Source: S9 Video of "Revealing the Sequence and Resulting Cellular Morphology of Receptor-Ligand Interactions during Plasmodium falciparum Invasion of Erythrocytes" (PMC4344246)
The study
The authors film live blood-stage malaria parasites as schizonts rupture and release merozoites among human erythrocytes. They block individual parasite-erythrocyte interactions with enzymes, antibodies, peptides, small molecules or gene deletion, and compare how merozoites and erythrocytes behave.

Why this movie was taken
It is the anti-PfRh5 condition. Strain D10 PfM3' parasites are filmed with rabbit polyclonal IgG against PfRh5, a merozoite protein that binds basigin on the erythrocyte; the antibody is used to block that binding. Single-panel transmitted-light view, 37°C, no fluorescent marker. Captured at 4 frames per second and played at 2x real speed; many file frames are duplicates. The printed clock runs from about 3 s to 1 min 20 s. No scale bar is given. A red arrow appears in the last frame; its meaning is not stated for this movie (in S1 Video, coloured arrows mark individual merozoites).

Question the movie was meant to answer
With anti-PfRh5 antibody present, what do merozoites do when they meet erythrocytes, and does the erythrocytes' shape change, when and how?

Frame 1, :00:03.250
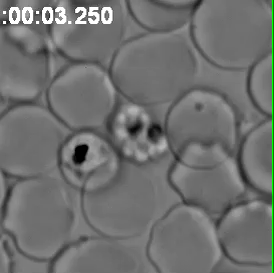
A mature schizont, the end stage of *P. falciparum*'s roughly two-day cycle in the erythrocyte, sits among its potential next hosts and appears poised to release its daughters. Its merozoites are already segmented, showing as bright beads packed around two dark masses of haemozoin, the crystallised haem left from digested haemoglobin. Two pigment masses probably mean that two parasites matured in one cell or in two closely apposed cells. The compact neighbouring infected cell holds one dense pigment body, but I cannot resolve individual merozoites in it.

Normally, egress scatters merozoites, which have only minutes to invade. From other work, a merozoite attaches, deforms the erythrocyte through EBA and Rh ligands, and brings its apex to the membrane. PfRh5 then binds basigin, before AMA1–RON2 forms the tight junction and the actomyosin motor drives entry. The host often then shrinks into a spiky echinocyte. Antibody against PfRh5 therefore tests which of these responses need that binding.

At this point no free merozoite is evident near the schizont. Most surrounding erythrocytes have smooth outlines, though some are angular where crowded and one has a slightly scalloped rim, so later shape changes must be judged against that baseline. The small dark spot on one neighbour could be an early parasite or something on its surface.

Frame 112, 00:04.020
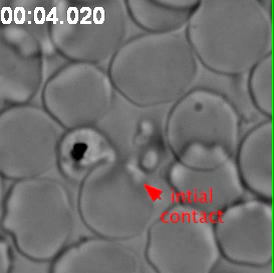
The schizont has ruptured, and a released merozoite has made first contact with a neighbouring erythrocyte about 4 s later. The clock runs down to rupture and then up, so my first note's 3.250 was before egress and this interval spans about 7 s. The merozoites shifted slightly while still packed, spilled out by 0.5 s and were scattered by 1.75 s. In other work, parasite proteases weaken the enclosing membranes, then the erythrocyte membrane curls and everts, flinging merozoites outward. Both haemozoin masses were lost from the cluster together, favouring one doubly infected cell.

The annotated merozoite lies at the near margin of the erythrocyte beside the former schizont. Antibody has therefore not prevented egress or initial contact, as expected if PfRh5 acts later; first attachment probably relies on weaker surface interactions. That erythrocyte shows no clear indentation yet. The adjacent infected cell remains intact, but its edge facing the gap is drawn into a small point by about 2.3 s, before the annotated contact, so crowding, flow or the parasite within probably shapes it at this stage.

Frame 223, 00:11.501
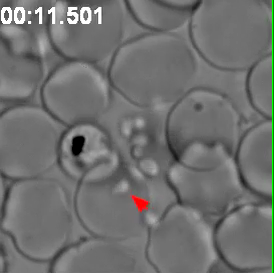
The marked merozoite has stayed with its first erythrocyte for about 7.5 s, shifting back and forth along the near margin and over the adjacent surface without going in. That persistence suggests a loose, reversible attachment that survives anti-PfRh5, though Brownian motion in a crowded space could also help keep it there.

The erythrocyte largely holds its shape until about 10 s. By 11.5 s its upper and side margins have shifted, and it overlaps the adjacent infected cell more broadly, while that cell's pigment has also moved. The infected cell's point toward the gap sharpens by about 9 s and blunts by 11.5 s, so that cell is changing shape while the merozoite is still only loosely attached. This may be the start of merozoite-driven deformation, which other work attributes to EBA/Rh binding upstream of PfRh5–basigin, but the two cells could simply be sliding past each other. I see no clear wrapping around the merozoite and no spiky echinocyte.

The other merozoites jostle in the gap, and one reaches the space between this erythrocyte and the next. None has visibly entered, but it is too early to credit the antibody.

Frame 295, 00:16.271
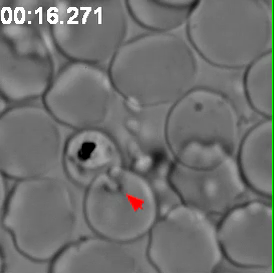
The marked merozoite is now strongly deforming its erythrocyte, so anti-PfRh5 has not blocked this step. The on-screen label "start def" appears at about 11.8 s, roughly 8 s after first contact, yet the rim stays fairly smooth until 13.8 s. By 14.8 s it buckles inward at the merozoite, by 15.5 s a deep cleft has formed, and by 16.3 s the membrane folds into a notch around the contact site. The erythrocyte has also become narrower and drawn back from much of its overlap with the infected cell, which favours active deformation over the passive sliding I left open.

Probably EBA/Rh ligands grip the membrane while the parasite's actomyosin motor pulls on it, perhaps helped by signalling that softens the host cytoskeleton (PMC5333951). This fits PfRh5–basigin acting later. The notch is not entry: I see no merozoite sealed inside, and no echinocyte.

Another merozoite meets the erythrocyte across the gap without clearly denting it, so contact alone does not produce this response.

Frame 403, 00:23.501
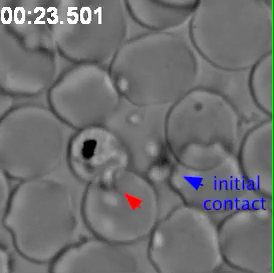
The marked merozoite keeps working its erythrocyte's membrane but has not converted this grip into entry. The cleft becomes a narrow groove by 17.5 s, is shallower around 20–21 s, then folds around the merozoite again from about 21.8 s, so the deformation waxes and wanes. This suggests repeated gripping and slipping: the motor and EBA/Rh adhesion probably still work while antibody prevents PfRh5–basigin from committing the parasite to junction formation. Merozoites lacking PfRh5 behave similarly in other work: they deform the erythrocyte as strongly as normal at first, then go through prolonged rounds of stronger and weaker contact (PMC9712106). Deformation before successful invasion varies widely in length (PMC10529537), so persistence here fits a block but does not prove one. The infected cell's rim also curls at the contact, perhaps pulled by the same merozoite. The pale patches in the erythrocyte are not convincing internalised parasites, and no echinocyte forms.

A second merozoite is now labelled as making initial contact with the angular erythrocyte across the gap, so the contact I reported there earlier may have been only proximity. Others touch or overlie neighbouring erythrocytes without clearly deforming them.

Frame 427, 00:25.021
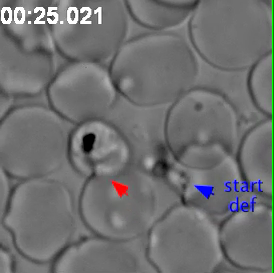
A second merozoite is now deforming its own target, so with anti-PfRh5 present strong membrane remodelling is not peculiar to the first pair. It slides along the near margin of the angular erythrocyte across the gap, and the "start def" label appears at about 24.0 s. That margin is still fairly straight at 24.5 s, kinks at 24.75 s and is scalloped around the merozoite by 25.0 s. Contact led to deformation within about a second or two, against roughly 8 s for the first merozoite. The difference may reflect how soon the apex, with its EBA/Rh ligands, faced the membrane, though orientation cannot be seen here.

Meanwhile the first erythrocyte's fold flattens and the infected cell rounds up and shifts slightly away, consistent with the first merozoite's grip slackening again. I see no entry there, and neither erythrocyte has become an echinocyte. The dark body beside the second merozoite is probably haemozoin from the ruptured schizont, and could be obscuring part of the contact.

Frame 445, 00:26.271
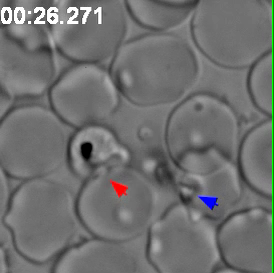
The second merozoite's deformation of the angular erythrocyte is spreading from the contact to much of the cell. From 25.0 to 26.0 s the near margin folds more deeply around the parasite, and by 26.3 s a dark rim partly encircles it. The far margin also draws inward, opening a gap to its neighbour. A local pull can do this because the spectrin-backed membrane transmits tension across the cell. The parasite probably pulls through EBA/Rh adhesion and its motor, both upstream of the antibody's target. This is wrapping, not demonstrable entry.

The first merozoite's slackening was brief. By 25.8 s the infected cell's rim is drawn into a curled lobe beside it, while its first erythrocyte is rounder and only locally disturbed at the contact. The pull now seems to fall mainly on the infected cell, although that cell's edge was already pointed here before any marked deformation, so its own parasite or shape could contribute. A small ring-like body nearby could be a merozoite or a membrane remnant. No echinocyte has formed.

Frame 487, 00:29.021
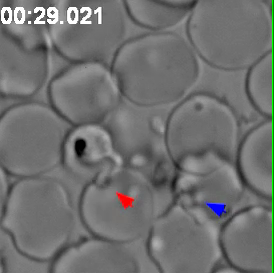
Both marked merozoites keep remodelling host membrane without demonstrable entry, so their grip still outlasts anti-PfRh5. At the first contact, the infected cell has drawn back slightly, and its curled lobe has stretched into a narrow neck toward the merozoite. The first erythrocyte's rim folds again there from about 28 s, so I would revise my view that the pull falls mainly on the infected cell: the parasite probably bridges both, and its adhesion holds as they separate.

The second merozoite's contact changes faster. The angular erythrocyte crumples into several dark folds by 26.8–27.3 s, pinches into stacked lobes at 27.8 s, then by 28.8–29.0 s regains some of its near margin while folds persist farther in. The next erythrocyte's adjoining end becomes pointed, with a pale flap at the shared border from about 27.8 s, so this traction probably reaches a second cell. The shifting pattern suggests motor-driven pulling against elastic recoil from the spectrin skeleton. A rounded body within the folds could be the merozoite or a membrane lobe, so wrapping cannot be told from internalisation. Neither target shows a spiky echinocyte.

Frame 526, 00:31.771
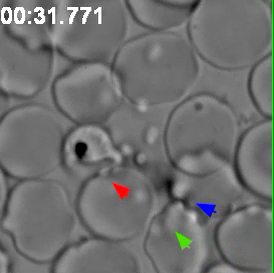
A third merozoite is labelled at about 30.0 s as making initial contact with the erythrocyte beside the second merozoite's target, so anti-PfRh5 is still not stopping new attachments 30 s after egress. That erythrocyte's upper end then changes: by 31.3–31.8 s it bulges into a pale, narrow lobe, with a bright body along its side. The third merozoite may already be gripping it, but no label marks deformation yet, and because this end was already pointed before the contact, the second merozoite at the shared border could be tugging both cells.

The second target is partly recovering. The angular erythrocyte's stacked folds merge into one pale lobe, pinched beside the pigment, while the surface farther in smooths out. Probably traction has weakened and the spectrin skeleton is springing back; entry could also end deformation, but I cannot identify an internalised parasite.

The first erythrocyte is likewise rounder, disturbed only at its contact, while the infected cell's neck persists there, suggesting adhesion outlasts strong pulling. No echinocyte has formed.

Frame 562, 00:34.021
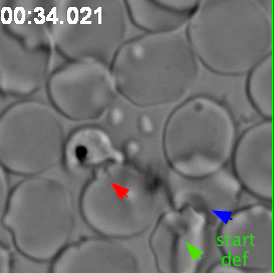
The third merozoite is now strongly deforming its erythrocyte, so at a third site this step persists with anti-PfRh5 present. Its "start def" label appears at about 32.8 s, nearly 3 s after initial contact. Small dimples form at the erythrocyte's near end by 32.5 s, and by 33.3–34.0 s a dark furrow runs far along the cell while that end is drawn into points. Local gripping, probably through EBA/Rh ligands and the motor, seems to buckle the spectrin-backed membrane well beyond the contact.

The recovery I described in the second target was incomplete: its pale lobe flattens, and by 33.8 s a curved fold arches from the shared border. The second merozoite may be pulling again, or the third may be tugging both cells. The pigment has moved away, yet I still cannot see an internalised parasite.

The first erythrocyte keeps a small notch beside the infected cell's persistent neck. Other merozoites drift in the gap unattached, and no echinocyte has formed.

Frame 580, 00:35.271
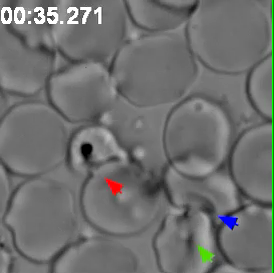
The third erythrocyte's deformation is shifting rather than resolving, so this merozoite, too, keeps working the membrane without clear entry under anti-PfRh5. Its long furrow darkens until about 34.8 s, then breaks into separate dark folds by 35.0–35.3 s as the cell broadens on one side and a pale ridge persists on the other. Probably the grip has moved or partly slipped, letting the spectrin skeleton recoil in places. Small rounded shapes in the opened furrow could be the merozoite or membrane lobes.

The second target keeps its arched fold at the shared border while its side margin rounds outward, suggesting that traction there is now local. At the first contact, the erythrocyte's notch smooths out by about 34.8 s, and the infected cell's neck becomes broader and shorter as the two cells settle together, consistent with weakening pull.

One free merozoite has reached the small erythrocyte bordering the gap, whose outline is becoming angular, though crowding could explain that. Another slides across a larger neighbour to its edge without denting it. No echinocyte is visible.

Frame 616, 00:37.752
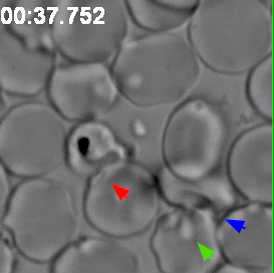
The third erythrocyte is rapidly recovering over most of its surface, while deformation persists where its merozoite probably still grips. Its long furrow fades within about half a second and is gone by 36.5 s, but small lobes and a bright oval body remain at the near end, and the adjoining side margin becomes notched by 37.3 s. Probably traction has become local, letting the spectrin skeleton recoil elsewhere. The oval body could be the merozoite or a membrane lobe, so this relaxation cannot be read as entry. The second target's arched fold flattens at the shared border but does not clear.

The weakening I inferred at the first contact did not last: the erythrocyte's edge crimps there from about 36 s, and the infected cell's neck curls into a hook by 37.8 s. Renewed pulling fits repeated grip and slip under anti-PfRh5. Other merozoites lie over two erythrocytes bordering the gap without clearly denting them, and no echinocyte has formed.

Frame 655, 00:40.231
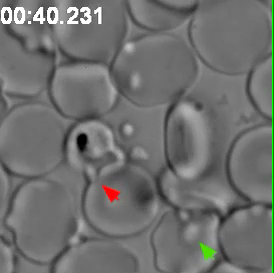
The second merozoite's pull on its target is fading. The dark fold at the border shared with the third erythrocyte thins from about 38.5 s, and by 40.2 s the angular erythrocyte is smoother, keeping a pale crease and a kinked corner. Its marker disappears by 39.5 s, perhaps because tracking ended, so detachment is unproven and I see no internalised parasite. The third erythrocyte keeps recovering: its near-end lobes flatten while rounded bodies remain at and inside that edge.

At the first contact, the marker follows a bright elongated body that appears between the infected cell and the erythrocyte by 39.5 s, forming a second bridge beside the hooked neck. Probably the merozoite has shifted its grip and still tethers both cells, although this could be drawn-out membrane. The erythrocyte stays nearly round, so adhesion again outlasts strong deformation, as expected if anti-PfRh5 blocks commitment to entry.

The oval erythrocyte narrows mainly by tilting edge-on, not by visible merozoite pulling. No echinocyte has formed.

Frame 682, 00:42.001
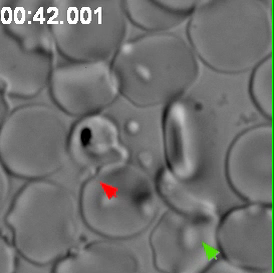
The second merozoite's target is being drawn up again, so the fading pull I described was only a pause. The angular erythrocyte narrows to a curved band from about 41.3 s, and by 42.0 s its corner bulges into a bright lobe over a dark crease at the border shared with the third erythrocyte. Renewed gripping by either merozoite could fold both cells there, although the angular cell may also be tilting, as its oval neighbour continues to do. As the oval cell turns edge-on, the dark spot first seen over it stays in place and is left outside its outline, so that spot is something on the glass, not an early parasite. The third erythrocyte stays otherwise smooth, and the pale oval body within its outline still cannot be called an internalised parasite.

At the first contact, the elongated body shortens and becomes faint by 41.3 s while the infected cell's hook persists. Adhesion there is probably holding without strong traction, though the body may have left focus.

On another neighbour, an elongated merozoite swings through roughly a quarter turn without denting the surface, suggesting loose contact with no fixed apical grip. No entry or echinocyte is evident.

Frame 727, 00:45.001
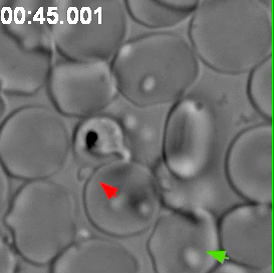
The first merozoite's deforming activity is annotated as finished ("end def", about 43.3 s), roughly 31 s after it began, and its erythrocyte has recoiled to a smooth disc. A small rounded body still sits just outside that rim, so attachment probably outlasts traction without entry. Untreated invasions also pause between deformation and penetration, so this ending alone does not prove a block. The infected cell's neck persists and tapers to a point, so ongoing pull by this merozoite cannot readily explain it; residual tethering might.

The third merozoite's marker follows the pale oval body as it moves deeper across its erythrocyte's outline, so that body is probably this merozoite, not a membrane lobe. Its travel over a largely smooth cell favours surface sliding with weak grip, though internalisation cannot be excluded.

The second target's band spreads and fades by 43.8 s. Because its oval neighbour also turns back toward face-on, tilting may explain more of the narrowing than my "drawn up again" implied. A fold remains at the shared border, and the margin facing the first erythrocyte becomes lumpy beside a small ring-like body by 44.5 s. That body could be the second merozoite or a new arrival. No echinocyte has formed.

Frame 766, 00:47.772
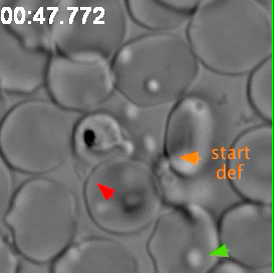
A fourth merozoite has engaged the membrane where the oval and angular erythrocytes meet, so anti-PfRh5 still permits new attachment and deformation more than 45 s after egress. Initial contact is labelled at about 45.3 s and "start def" at 47.0 s. The angular erythrocyte responds most: its margin facing the first erythrocyte, already lumpy beside a ring-like body before this contact, becomes scalloped by 46.5 s, ragged by 47.25 s, then blunter. By 47.8 s the ring-like body lies just inside that outline, next to the contact. The oval cell keeps a smooth outline. Probably EBA/Rh-mediated gripping is crumpling a locally slack membrane, but because the roughness began earlier, the second merozoite may share in it. The ring-like body could be either parasite, over the surface, partly wrapped or inside. Because the roughness is one-sided and quickly shifting, I do not read it as an echinocyte.

The first erythrocyte stays smooth after its "end def", and the body outside its rim fades, leaving detachment or loss of focus unresolved. The infected cell's neck persists regardless, ending in a rounded tip. The third merozoite barely moves over its mostly relaxed target, and no entry is demonstrable.

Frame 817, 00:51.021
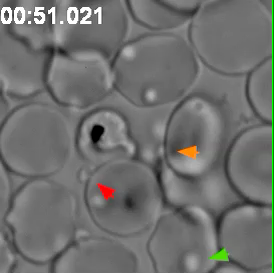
The fourth merozoite's deformation is short-lived: the angular erythrocyte has largely recoiled within about 3.5 s of "start def". Its scalloped margin facing the first erythrocyte stays lumpy to about 49.3 s, smooths by 49.8 s and is even by 50.5 s. The oval erythrocyte is briefly pinched inward at the shared contact near 48.3 s, so both cells were pulled. Probably EBA/Rh-mediated grip slipped and the spectrin skeleton sprang back, which fits a block at PfRh5–basigin, though a pre-entry pause would look alike. The ring-like body stays just inside the angular cell's outline until about 50.3 s, then fades there as the margin straightens. It could be a merozoite losing its grip or one that has gone in; nothing here separates the two. The oval cell's later broadening is probably tilting.

The first erythrocyte remains a smooth disc, while a small ring-like body, possibly a merozoite or membrane remnant, becomes clearer just outside its rim. The infected cell rolls slightly but keeps its neck, now a curved tail. Another merozoite turns and slides over a neighbouring erythrocyte without denting it. No echinocyte has formed.

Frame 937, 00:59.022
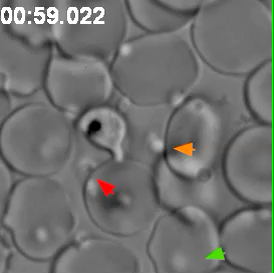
The first four contacts have become quiet: merozoites linger on or near erythrocytes, but none visibly renews the strong deformation. About 16 s after "end def", the first erythrocyte is still a smooth disc. One pale body shifts along the inside of its outline and another small body stays just outside; either could be the first merozoite, so my earlier choice of the outer one was too firm. The inner body could lie on the surface or inside.

The infected cell does change, rotating and drawing out into a teardrop from about 55 s until its neck points at, and seems to meet, the first erythrocyte. A sticky remnant may be tethering them, or membrane tension may be at work.

The oval erythrocyte stays smooth despite a merozoite beside its marked margin. A small body, bright at 51.5 s and dark from 53 s, works round the oval cell's rim where it overlaps the angular cell. It is probably the ring-like body from their contact, and keeping to that rim favours a merozoite in the crevice between the cells over one sealed inside. The third merozoite fades over its largely relaxed target.

No echinocyte has formed. Other work links PfRh5 function to a calcium flux and echinocytosis (PMC9712106), but spiking typically follows completed invasion by some 40 s (PMC10529537), so its absence is not yet informative.

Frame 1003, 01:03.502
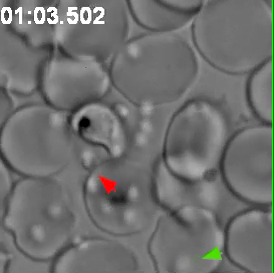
Attachment is now giving way to release at the oval erythrocyte, where a merozoite leaves without entering. The body at its marked margin, probably the fourth merozoite, moves off by 1:00.5 and joins other bodies drifting in the gap; another leaves the cell's upper end for the neighbouring erythrocyte's edge. The margin stays smooth, so adhesion is reversible when entry does not follow, as expected if anti-PfRh5 stops PfRh5–basigin from leading to a tight junction. The marker had gone by 59.3 s, and the small dark body on the oval cell's rim, which reaches the far side of the overlap by 1:02.8, is a rival candidate. Its continued travel along the rim again favours a position outside the cells.

The first merozoite's marker stays with the pale body just inside its erythrocyte's outline, which favours that body over the outer one. It barely moves, but could lie on the surface or inside. Several more pale bodies become clear over this and other erythrocytes near 1:03.5, probably through a slight focus change rather than simultaneous new attachments.

The infected cell's neck broadens into a blunt comma-shaped end by about 1:01.3, probably because tension on it is relaxing. No renewed strong deformation or echinocyte appears.

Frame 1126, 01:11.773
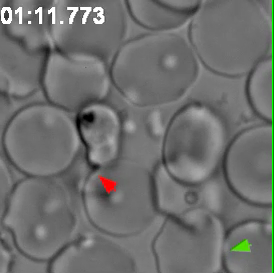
The third merozoite appears to be leaving its erythrocyte without entering. Its marker moves from over the cell to the far margin by about 1:06–1:08, and by 1:11.8 it lies beyond that margin, at the next erythrocyte. The merozoite itself is too faint to follow throughout, but this path favours surface sliding over the internalisation I could not exclude. Weak attachment probably let go because anti-PfRh5 kept it from becoming a tight junction.

The body from the oval cell's rim moves over the angular erythrocyte from about 1:04 and shows there as a distinct ring of about merozoite size by 1:05 and again at 1:11.8, drifting several of its own widths. Such wide travel favours a merozoite loose on the surface. Its ring-like look within the outline also resembles a newly entered parasite, so it is the least certain case, but the cell is neither freshly folded nor spiky.

The first merozoite remains unresolved: the pale body inside its erythrocyte's rim fades, and by 1:11.8 a faint body lies at or just outside that rim. The smooth disc is neither dented nor spiky nearly 30 s after "end def".

The infected cell's comma straightens into a broad lobe by about 1:08, its end abutting a small dark body at this erythrocyte's edge. Continued relaxation with residual sticking probably explains this better than renewed traction.

Elsewhere a merozoite glides or drifts across one erythrocyte without denting it, a pair tumbles in the gap, and no echinocyte forms.

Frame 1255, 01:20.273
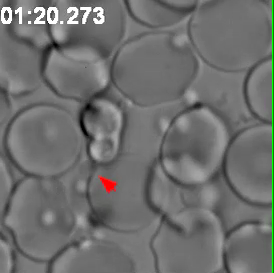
The merozoites end the movie loosely in contact or adrift, with no demonstrable entry. Two slide over the large erythrocyte beyond the gap: one follows its near side to the edge facing the oval cell, the other crosses to the far edge by about 1:18.8, and its outline stays undented. Merozoites from the gap reach the oval erythrocyte, also without folding it. Over the angular erythrocyte, the ring-like body turns into a bright oblong by 1:13–1:15, then blurs to a faint ring and nearly vanishes; this tumbling suits a loosely held surface merozoite, though entry there is not excluded. Surface adhesion thus outlasts strong gripping, as expected if anti-PfRh5 blocks commitment through basigin, though some motion may be drift.

The first erythrocyte remains a smooth disc about 37 s after "end def". A dark body, probably haemozoin, and a pale companion travel across its outline toward the far rim, which favours material passing over or under the cell. The marker shows no distinct merozoite, so its fate is unresolved. The infected cell's lobe rounds off and the dark contact at its tip fades, suggesting the tether is loosening.

The third merozoite's marker disappears at about 1:13.5, while folds persist near the shared border. No echinocyte forms by 1:20. The mean lag from completed invasion to spiking is about 40 s in other work (PMC10529537), so this fits a block after deformation but leaves late entry or echinocytosis possible.

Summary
A merozoite invades by attaching to an erythrocyte, deforming it, committing through PfRh5–basigin and a tight junction, then driving itself in. Here a mature schizont, probably holding two parasites, ruptures at clock zero (the 3.250 frame precedes egress) and scatters its merozoites within about 2 s. The first touches a neighbouring erythrocyte at about 4 s and is labelled as deforming it from 11.8 s. Deep folding waxes and wanes until "end def" at about 43.3 s, when that erythrocyte recoils to a smooth disc. Three other merozoites are labelled as starting deformation at about 24.0, 32.8 and 47.0 s. Folds spread across their targets, then largely relax, probably as EBA/Rh grip slips and the spectrin skeleton springs back. From about 55 s contacts are mostly quiet: merozoites slide, linger or leave, while a fold persists between the second and third targets. I could demonstrate no entry and saw no echinocyte by 1:20.

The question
With anti-PfRh5 present, merozoites still attach and strongly deform erythrocytes, repeatedly and often within seconds of contact, but none demonstrably enters. Deformation is clear at 25.0 s (second merozoite), 35.3 s (third) and 47.8 s (fourth, perhaps with the second). The first target is smooth again by 47.8 s and remains so at 1:20.3, with no echinocytosis. This fits PfRh5–basigin acting after deformation and before junction formation, and merozoites lacking PfRh5 likewise show prolonged rounds of deformation without entry (PMC9712106). In the study's untreated movie of the same strain, one target is labelled as invaded within about 5 s of its "end def" and turns spiky about 30 s after it. The first target here stays smooth for 37 s, only a little longer, and published lags vary widely (PMC10529537). The movie therefore answers what happens to erythrocyte shape clearly, but the block only partly: there is no control IgG here, some merozoites are lost from focus, and internalisation cannot be scored reliably without a label. The least certain case is a ring-like body over the second target from 44.5 s; its travel along the oval cell's rim and its tumbling favour the surface, but do not prove it.

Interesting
1. The neighbouring infected cell is drawn into a neck at the first merozoite's contact (35.3 s), which persists after "end def" and ends as a two-lobed shape (1:20.3). A smaller point formed on that side by about 2.3 s, before contact, so the merozoite is unlikely to be the only cause. It may bridge two cells and leave a sticky tether, or the inner parasite may be changing shape. The change is clear, its cause uncertain. Membrane and merozoite dyes, with deformation blocked, would separate these.

2. Deformation lasted about 31 s at the first contact but roughly 3.5 s at the fourth, and the labelled lag after contact was about 7.8, 0.5, 2.8 and 1.8 s in turn. Apical orientation, ligand supply or erythrocyte tension could set this. I am moderately sure of the variation, though four contacts are few and the fourth site was already uneven. Apical-marker imaging across many events, with erythrocyte tension measured, would test it.

3. A merozoite left the oval erythrocyte at about 1:00.5, and the third apparently slid off its target by 1:11.8. Failed contacts may be reversible, possibly allowing another attempt. I am moderately confident of departure but not of renewed competence; tracking labelled merozoites after antibody washout would test this.

